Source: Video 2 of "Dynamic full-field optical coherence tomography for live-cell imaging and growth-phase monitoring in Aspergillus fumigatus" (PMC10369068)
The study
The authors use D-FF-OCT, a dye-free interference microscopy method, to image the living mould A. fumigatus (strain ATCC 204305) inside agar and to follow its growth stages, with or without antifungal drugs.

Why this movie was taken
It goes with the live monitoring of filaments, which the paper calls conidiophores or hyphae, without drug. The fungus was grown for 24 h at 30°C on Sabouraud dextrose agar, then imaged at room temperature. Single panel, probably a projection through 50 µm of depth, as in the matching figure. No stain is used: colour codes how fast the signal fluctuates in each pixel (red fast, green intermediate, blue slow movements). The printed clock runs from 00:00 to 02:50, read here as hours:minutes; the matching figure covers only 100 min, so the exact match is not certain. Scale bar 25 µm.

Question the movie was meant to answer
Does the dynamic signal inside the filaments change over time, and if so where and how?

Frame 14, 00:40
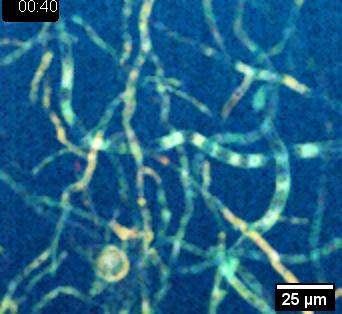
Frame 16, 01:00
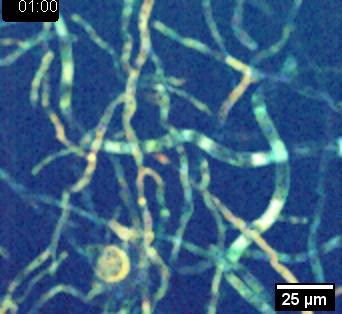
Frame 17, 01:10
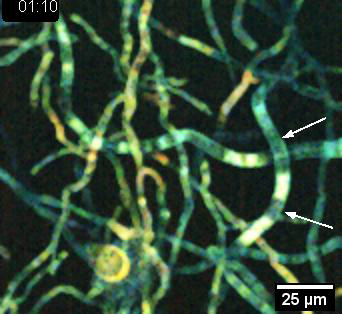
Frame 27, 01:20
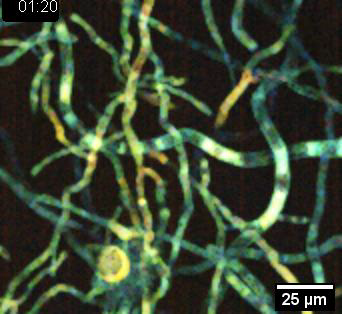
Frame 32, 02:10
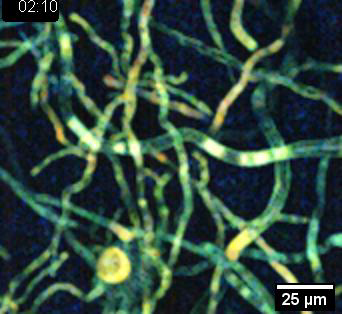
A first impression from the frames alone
One stretch of hypha falls silent between 00:40 and 00:50 and stays silent, while the part before it ends bluntly and later fluctuates faster. Seen: the arc and the strand feeding it carry signal until about 00:40. From 00:50 only a faint ghost tube is left, and it is still faint when the agar is dark again (01:10-02:00). The part above the fork now stops at a rounded end, and by 01:30-02:50 that end is brighter and faster. Neighbouring tubes keep streaming. Established: ascomycetes can plug septal pores to isolate damaged compartments. Inference: a septum was sealed and the compartment beyond it died or emptied, with no drug present and within one ten-minute step. The brighter near side may be cytoplasm collecting behind the plug. Spontaneous loss of a compartment in an unstressed control matters, because the same sign could be read as a drug effect. Caveat: the first surge of agar signal happens at the same time, so a depth change could contribute.

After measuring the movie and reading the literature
One stretch of mould filament lastingly goes silent
In one untreated Aspergillus culture, a single stretch of a wide filament, about 70 µm along the traced path, faded to near-silence over about half an hour and stayed so for the remaining 110 minutes, with a sharp fixed edge where the living part stops; why it faded is not known.

First, what could not be tested. The movie is a projection, so depth cannot be measured, and nothing marks septa, pores or living cells. Plugging and death are therefore inferences.

What is seen is one event in one tube, in one of three movies. A wide hypha of an untreated culture loses almost all its internal motion along a traced 68 µm. Relative brightness falls from 0.73-0.78 to 0.05-0.07 by 01:10 and stays at or below 0.12 for all later time points, while tubes crossing it keep streaming. Scaling, drift and sideways movement do not account for it. A scan for lasting loss finds this tube at 12 of 12 threshold settings, though only 6 of 12 are free of other hits; the recurring one in Video 1 is a partial dimming, to 0.31-0.40.

The living part ends at a fixed edge, about as sharp as the instrument resolves. This favours an internal boundary such as a septum over a tube tapering out of the imaged depth. A faint band at that place in 6 of 6 earlier frames agrees, but weakly: in a control its mean depth is matched at 49 of 467 positions, and its smallest depth at 6 of 467. A crossing strand could also produce it.

The first report needs correcting. The loss is a fade with half-times of 28-52 minutes, not one step. The living side does not brighten when the loss happens, only from about 01:40. Its faster colours are shared by other tubes.

Emptying, degeneration or vacuole filling of one stretch is the best account, at about 0.6. Reversible vacuolation is close behind: an arched hypha in Video 3, very probably the same run, fell as low and recovered, and parts of a living neighbour stayed dim for up to six time points. A depth change keeps about 0.2.

The paper does not report the event. Fig. 4A shows the field flipped and only after the loss; its time labels disagree with the movie clock, so durations may be off twofold. Figs 1-3 show another field; supplementary images could not be opened.

The nearest paper opened shows static empty, inactive sections in A. fumigatus with a sister method. What is left as new is a time course of one stretch fading: a modest caution that silence in a drug test need not be a drug effect. The depth stack at 00:30-01:10 would decide.

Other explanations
1. Reversible vacuolation or cytoplasm migration, with return after the movie ends: about 0.4, overlaps the best account. For: the Video 3 arch recovers; vertical-tube stretches are dim for up to 6 time points. Against: 12 of 12 last time points dark here.
2. Depth or focus change, or the tube leaving the 50 µm projection: about 0.2. For: starts during the agar surge at 00:30-01:00; the top-right strand fades too. Against: the tube stays dark after the agar is dark again; the edge is sharp rather than tapered; neighbours are retained. Cannot be closed without the stack.
3. Display scaling: below 0.03. The 99th percentile falls 165 to 112-129 and recovers by 01:10; the tube does not.
4. Sideways movement of the tube: below 0.03; maximum across the width gives the same loss.
Injury from cutting, mounting or drying the agar patch is a possible cause of rival-free emptying and is untested.

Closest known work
Nearest opened: PMC11595662 (passages), a sister label-free method in A. fumigatus: hyphae not homogeneously active, with "empty metabolically inactive sections" and visible septa. Same: silent and active stretches side by side without drug. Left as new: one stretch caught in the act of fading, and its time course.
PMC6078979 (passages): death of A. fumigatus compartments followed live, with living neighbours; differs: voriconazole, fluorescent reporters.
PMC5519613 (opened): A. niger; Woronin bodies limit cytoplasm loss after laser cutting; differs: deliberate wounding.
PMC10023807 (passages): A. oryzae; pores close on wounding, cold and other stress; differs: no label-free motion signal.
PMC3004950 (passages): vacuoles fill nearly the entire volume of old A. oryzae basal cells; supports rival 1; differs: over days.
Abstract only: PMC5345055, PMC6972715, PMC5656841.

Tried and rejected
Single ten-minute drop: rejected, half-loss times spread over 28-52 min. Build-up behind a plug at the moment of loss: rejected. Acceleration specific to the blunt segment: rejected, reddening is shared. My own first claim that the earlier cross-band marks a septum: weakened by the control on 467 positions. My own first claim of clean absence elsewhere: holds in 6 of 12 threshold pairs. Upstream-first spread: suggestive only. Top-right strand as a branch of the same compartment: too weak to assign. The "left wide" control path ran off its tube for 4 bins at 18 of 18 dark time points and was not used as evidence. Far-end septum: not resolvable.

